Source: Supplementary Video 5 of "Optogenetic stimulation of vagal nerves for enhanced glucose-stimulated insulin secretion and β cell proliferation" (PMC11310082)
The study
The authors use ChAT-ChR2 mice, whose cholinergic neurons, including vagal nerves, carry the blue-light-sensitive channel ChR2-EYFP. In one method, light-converting lanthanide microparticles are placed in the pancreatic ducts; near-infrared (NIR) light from outside the body makes them emit blue light locally (NIR-oVNS).

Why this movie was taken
It is the recording made after NIR-oVNS was started; Video 4 is the recording before it. The mouse is anaesthetised, the abdomen opened at the midline and the intestines exposed under a stereomicroscope. This is a single-panel colour view with no fluorescence. Dark blue spots are tissue dye painted on the intestine. A small symbol and light-blue line on one spot are the track drawn by motion-analysis software (Kinovea). The white strip is not identified. Movement was analysed over 10 s periods; no clock or scale bar is seen in the supplied frames, and the exact interval after stimulation began is not given.

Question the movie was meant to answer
How, if at all, does the intestine move during this stimulation, compared with before it?

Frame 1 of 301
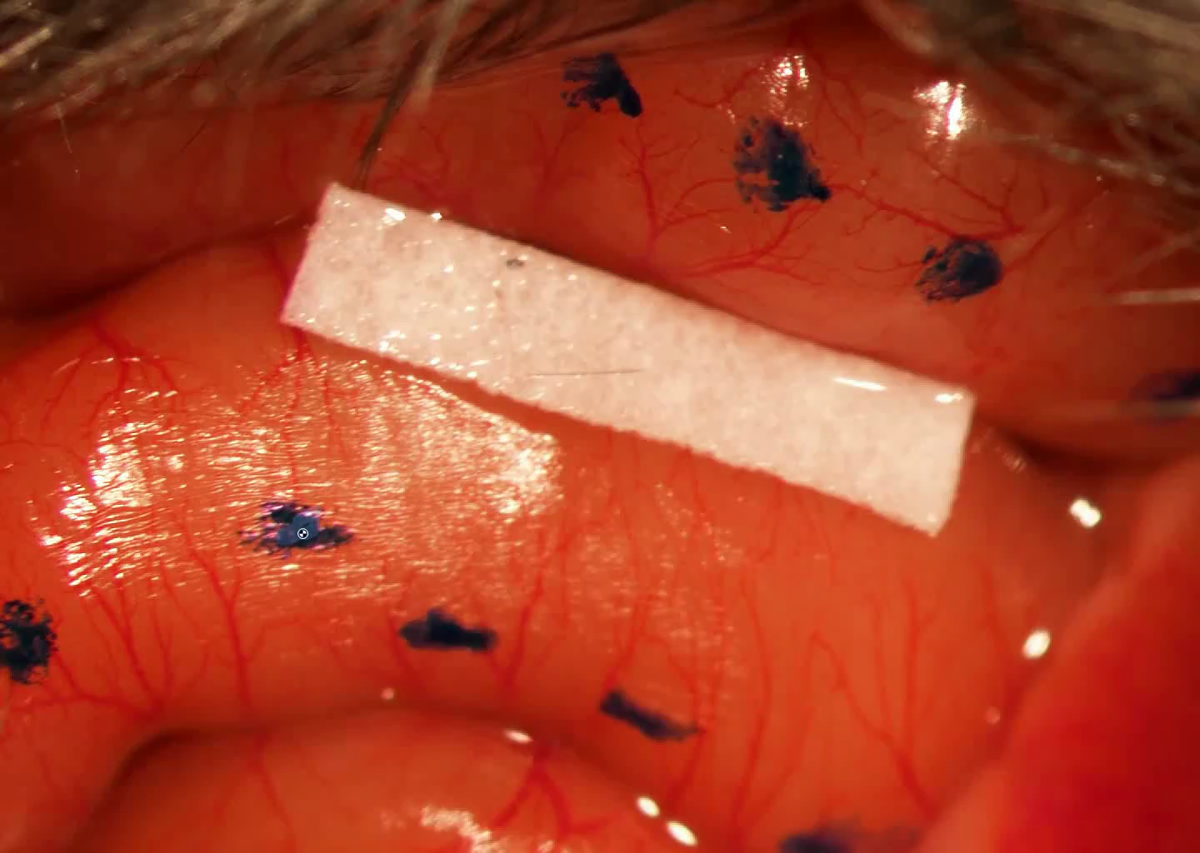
The mouse's intestine moves through two smooth-muscle layers: an inner circular layer that narrows the tube and an outer longitudinal layer that shortens it. Interstitial cells of Cajal pace this muscle with slow waves, and enteric neurons decide which waves become contractions. Vagal cholinergic fibres mostly act through those neurons, whose own cholinergic motor cells release acetylcholine onto muscarinic receptors, while inhibitory neurons relax the muscle.

The experiment asks whether light made in the pancreatic ducts, away from this gut wall, changes its movement. ChR2 depolarises the cholinergic fibres it reaches; the signal might then spread through vagal branches or reflexes to the intestine. Enteric cholinergic neurons carry the reporter in ChAT-ChR2-YFP mice (PMC5291392), so stray light reaching the gut would be another route.

Here the loops look full and perfused, with branching vessels running across the wall. The central loop is broad and smooth in outline, with no obvious contraction ring; its fine surface texture may reflect underlying muscle bundles or slight serosal wrinkling. The dye spots mark points on the wall, and the tracked one has no visible trail yet. One frame cannot reveal motility or tone. The recording is described as following the start of NIR-oVNS, but nothing in this frame shows stimulating light, so it serves only as a starting posture.

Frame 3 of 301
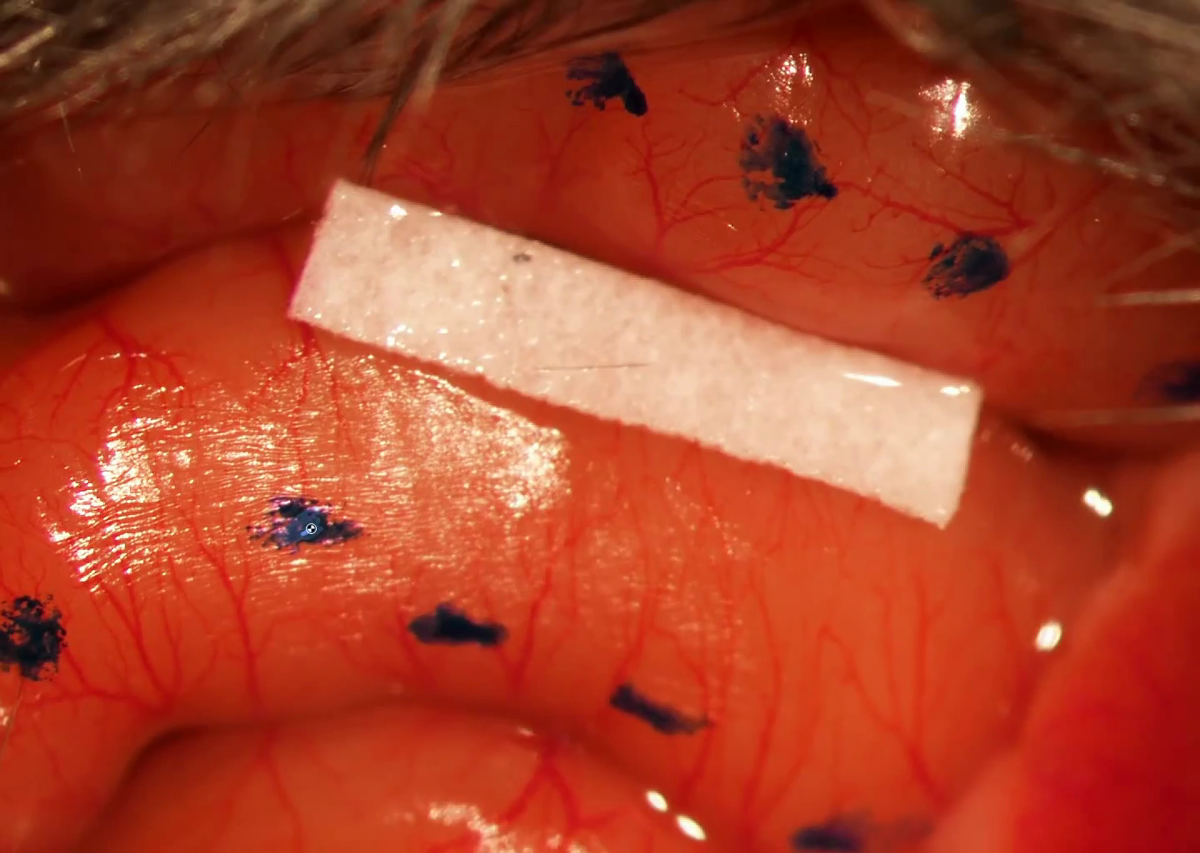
The loops are being carried together, with no clear contraction of the marked wall. The central loop's dye spots and vessels move in the same direction over both steps, while the neighbouring loop follows by a smaller amount and the fur barely moves, so the gut is shifting relative to the body surface. Local shortening of longitudinal muscle would draw dye spots together along the loop, and circular contraction would pinch its outline. Instead, the spots keep nearly the same spacing and the loop stays broad.

The push probably comes from outside this segment: a breath transmitted through the abdomen, or a contraction in a hidden loop pulling on the mesentery. The slightly larger shift on the central loop fits unequal tethering, but two short steps cannot separate these causes. The tracked spot's displacement therefore cannot yet be read as cholinergic drive to its own muscle; a return at breathing rhythm would favour passive motion.

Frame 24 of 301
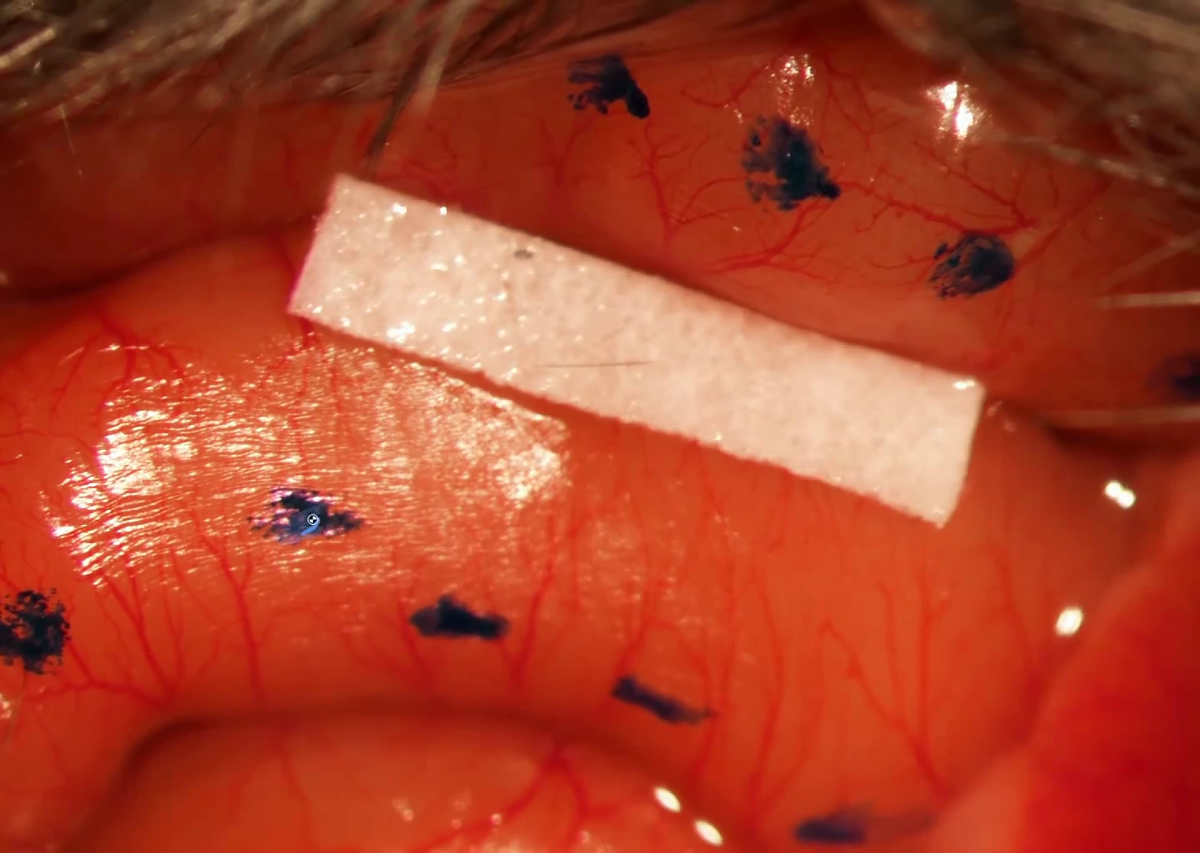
The central loop is still being displaced mostly as one piece, so its muscle shows no resolvable contraction. The marked wall moves quickly at first, toward the neighbouring loop and slightly along its own axis, then slows steadily and is almost at rest by about a third of the way through. In the last few frames it begins to slide back along the axis while keeping most of its sideways offset. Dye-spot spacing barely changes and no ring forms, so neither longitudinal nor circular shortening is evident here.

A fast start that decays into rest is the shape of an elastic recoil, so a push, probably a breath, may have ended just as the recording began. The quiet spell and the fresh slide would then belong to a slow breathing cycle. A hidden loop changing tone, or contents moving nearby, could also shift the mesentery, and less than one cycle cannot separate these. The late backward slide also carries the strip and changes how light catches the serosa, so the wall has probably tilted slightly. None of this yet shows that NIR-oVNS drives this segment.

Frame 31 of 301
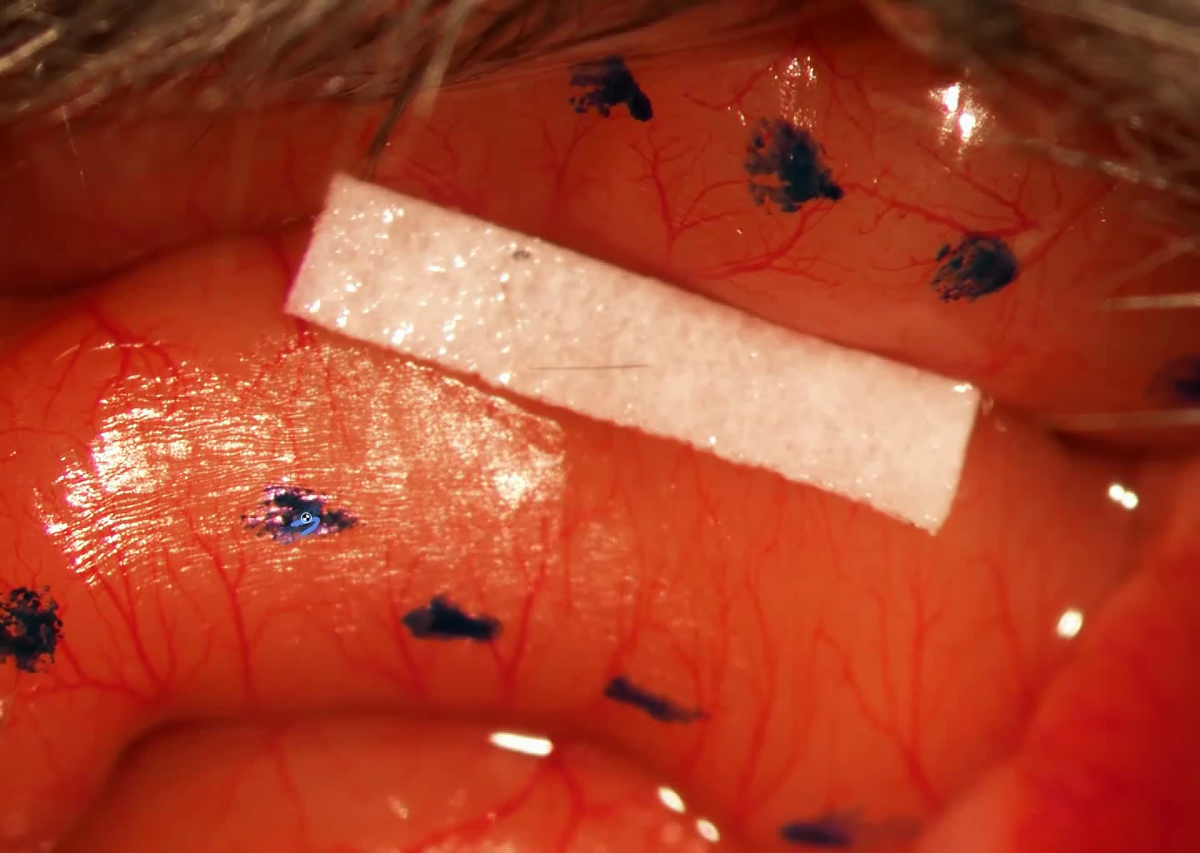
The exposed gut makes a brief outward-and-back movement laid over a slower rearrangement of the loops. The backward slide noted earlier continues for a few frames, carrying both marked loops together and displacing the central wall inward as well as along its axis, then reverses faster than the earlier held shift did. The fur at the wound edge makes a smaller excursion in the same direction at the same moment, so the body wall moves too. Such a shared, rapid excursion probably comes from a breath pushing through the abdomen.

The return is unequal: the neighbouring loop comes back to about its starting place or slightly beyond, while the central loop stays a little behind along its axis. The loops have therefore slid past each other. Meanwhile the adjoining loop on the inner side of the bend develops a growing glint that persists after the excursion reverses, suggesting its wall has tilted or bulged. Its contents or muscle tone may be changing, though passive rotation would look similar.

The central dye spots keep nearly the same spacing and no ring forms, so active shortening there remains unshown.

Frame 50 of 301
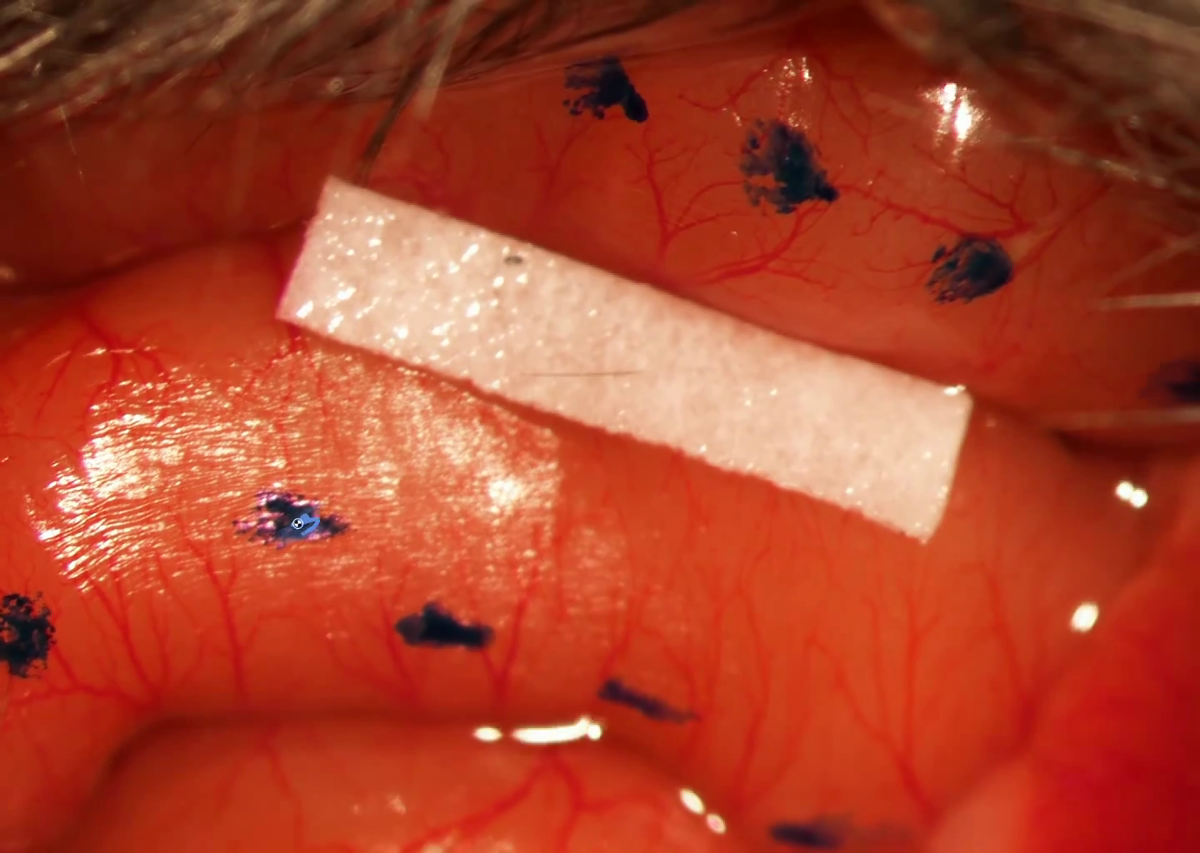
The intestine is mostly being rocked passively, and the rocking now seems to be repeating, but between rocks the central loop also bends slowly. After the earlier excursion its marked wall slips back only slightly along the axis. The middle dye mark eases inward, away from the neighbour, while the mark nearest the curve lags, so the loop's bend sharpens by a few degrees. In the last two frames the marks begin to slide in the same direction as before, and the neighbouring loop goes with them. If the 301 frames cover the 10 s analysis period, these slides begin somewhat under a second apart, a plausible breathing rhythm for an anaesthetised mouse, although two cycles are not enough to establish it.

The adjoining loop's glint splits and shrinks, then lengthens again a few frames before the new slide, so it follows the slow bending better than the breath. Changing contents or muscle tone there, or simple tilting, could each explain it.

A very faint single-frame glow now appears every sixth frame, about five per second at 30 frames per second. It is probably the pulsed stimulating light reaching the camera; it shows light delivery, not a response.

Dye-spot spacing along the central loop is essentially unchanged and no ring forms, so neither muscle layer shows a resolvable contraction here. Any cholinergic effect must be sought beneath the passive motion, as slower or local changes in shape.

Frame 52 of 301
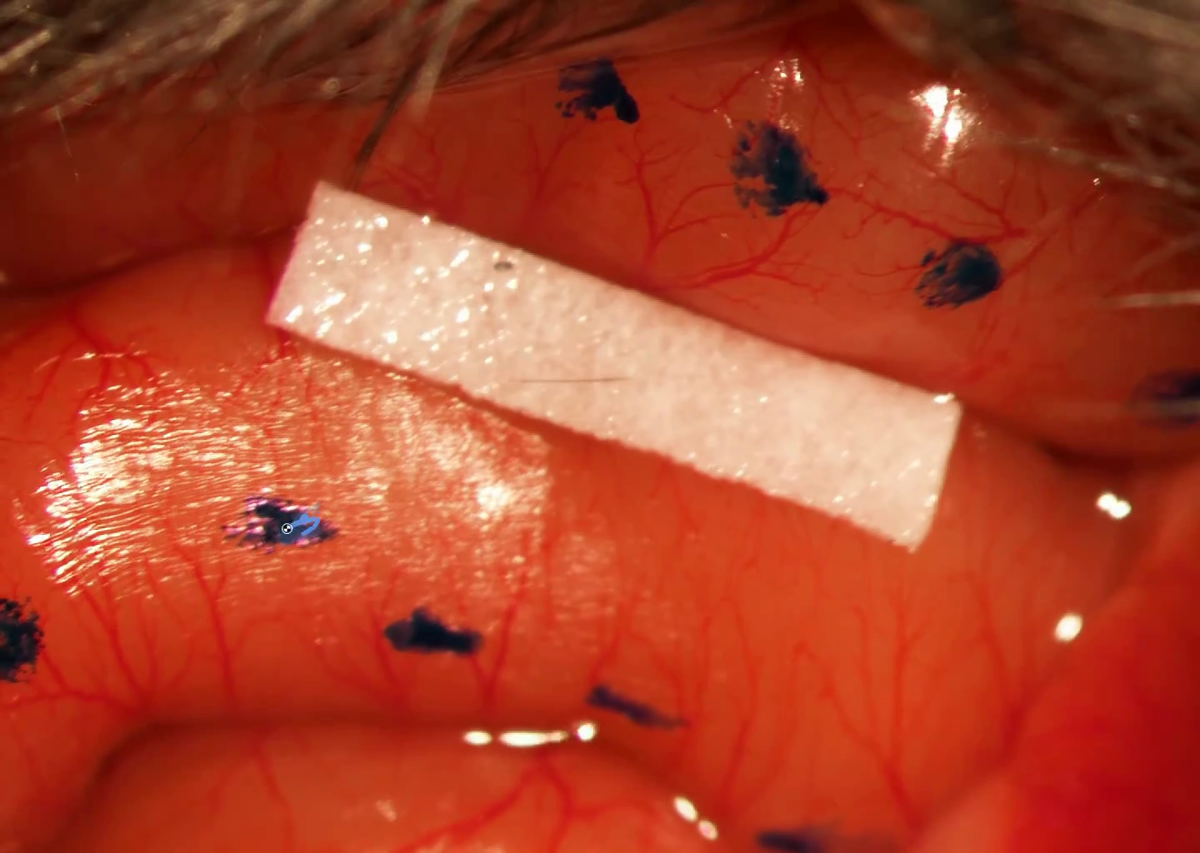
The passive slide that was starting at the last note continues and is still under way, with the second step at least as fast as the first. All the marked walls are carried the same way, the central loop about as far inward, toward the adjoining loop, as along its own axis. The fur at the wound edge moves the same way too, by roughly half as much, so the body wall shares the push. The neighbouring loop now travels almost as far as the central loop, whereas earlier it lagged, so the push is probably reaching the whole exposed bundle.

Dye-spot spacing on the central loop is unchanged and no pinch appears, so neither longitudinal nor circular muscle visibly shortens. The adjoining loop's glint thins and separates even as the slide continues, so it reports wall angle only loosely. A breath is the likeliest cause, since a contraction in one hidden loop would not readily move the body wall as well; a prompt reversal would favour breathing further. Nothing here can be assigned to NIR-oVNS.

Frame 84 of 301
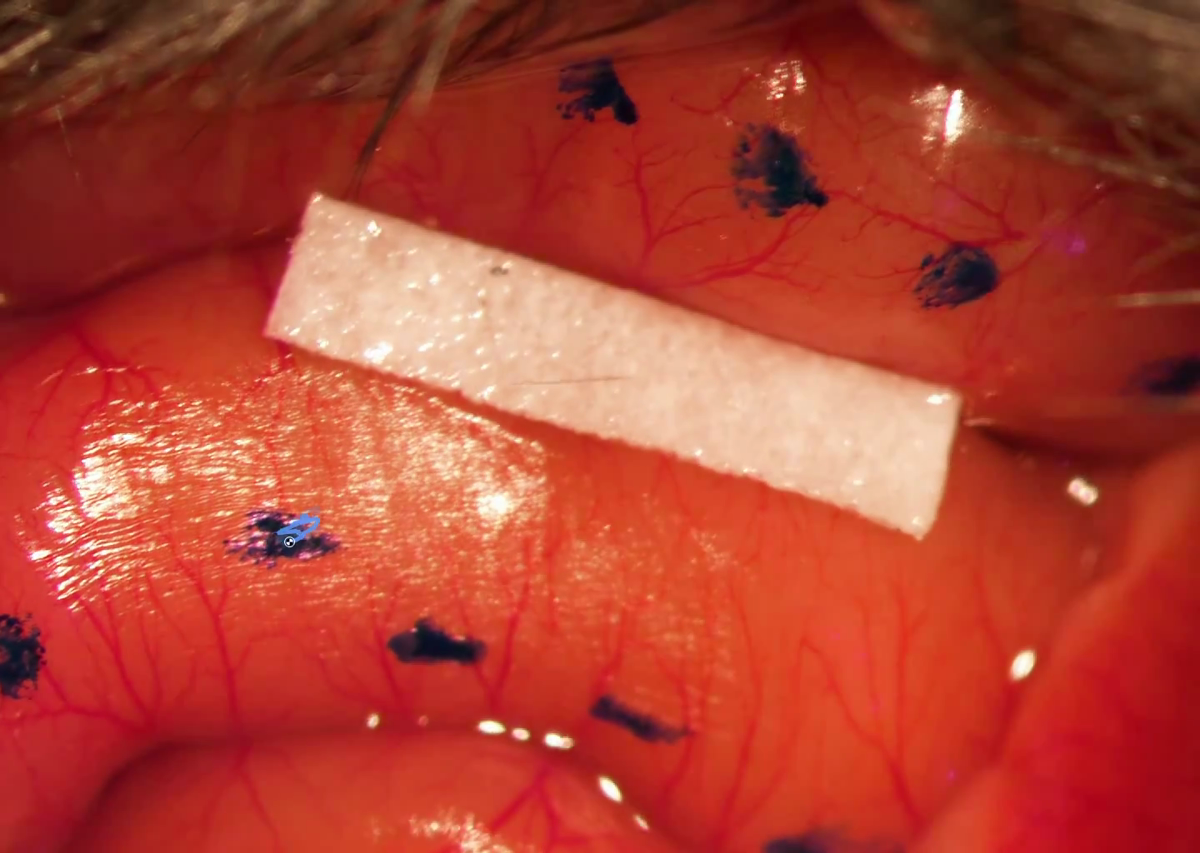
Two movements now separate: a repeating shared slide, probably from breathing, and a slower shift of the central loop. The slide reverses promptly, as I said would favour a breath. Both marked loops return together, pause, then slide the same way again in the last few frames, about as long after the previous slide as that one followed the first.

The neighbouring loop ends almost where it was one slide ago. The central loop does not: when it recoils it settles further inward than before the slide, by a similar amount at all three marks. Through the pause it creeps forward along its axis while holding that inward place. Its bend is sharpest just after the recoil and then begins to open, and the strip turns by about a degree, so the segment is bending and pivoting gently. A change in tone or filling of an adjacent or hidden loop could cause this, as could slow settling.

Dye-spot spacing barely changes and no ring forms, so active shortening remains unproven. A patchy glow flashes for single frames, every sixth frame, and grows brighter here; the current frame is one of them. It is probably the pulsed stimulating light and should not be read as altered perfusion.

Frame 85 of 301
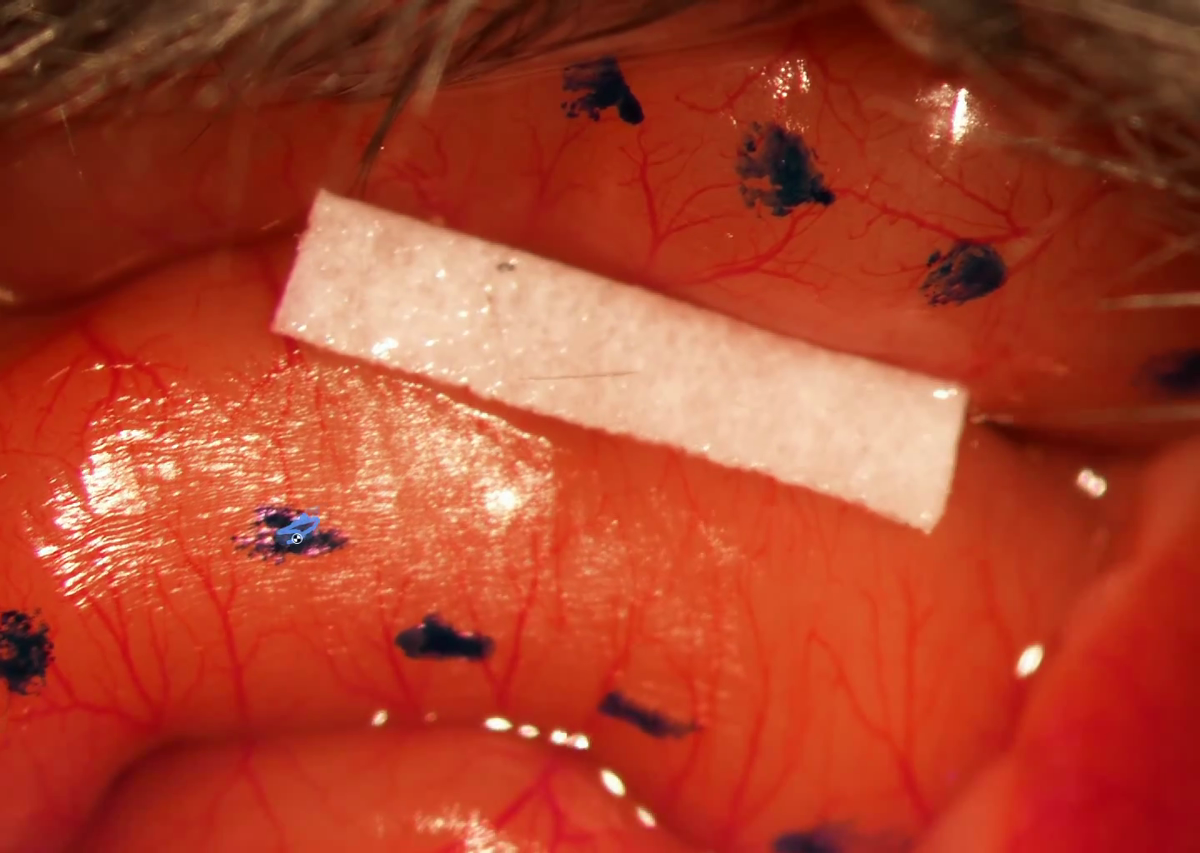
The shared slide has turned around: both marked loops are now being carried back, a prompt recoil that fits the end of a breath better than a sustained pull from a hidden contracting loop. The tracked wall steps back along the path it had just traced, and the neighbouring loop, mesenteric side of the bend and strip go with it. The central loop moves slightly farther and a little more sideways than its neighbour, so looser tethering or the pivot described earlier probably still modifies the motion. One step cannot show whether its slower creep will also be recovered.

The central dye spots keep their spacing and no ring forms, so neither muscle layer visibly contracts, and this step gives no evidence of cholinergic drive. The patchy glow disappears within one frame, too abruptly for a change in perfusion. Its strict recurrence every sixth frame, about five per second at 30 frames per second, fits a pulsed light source, and the recording made before NIR-oVNS has no such flashes. It is therefore a probable marker of stimulation pulses, although it cannot show that ChR2-bearing fibres responded.

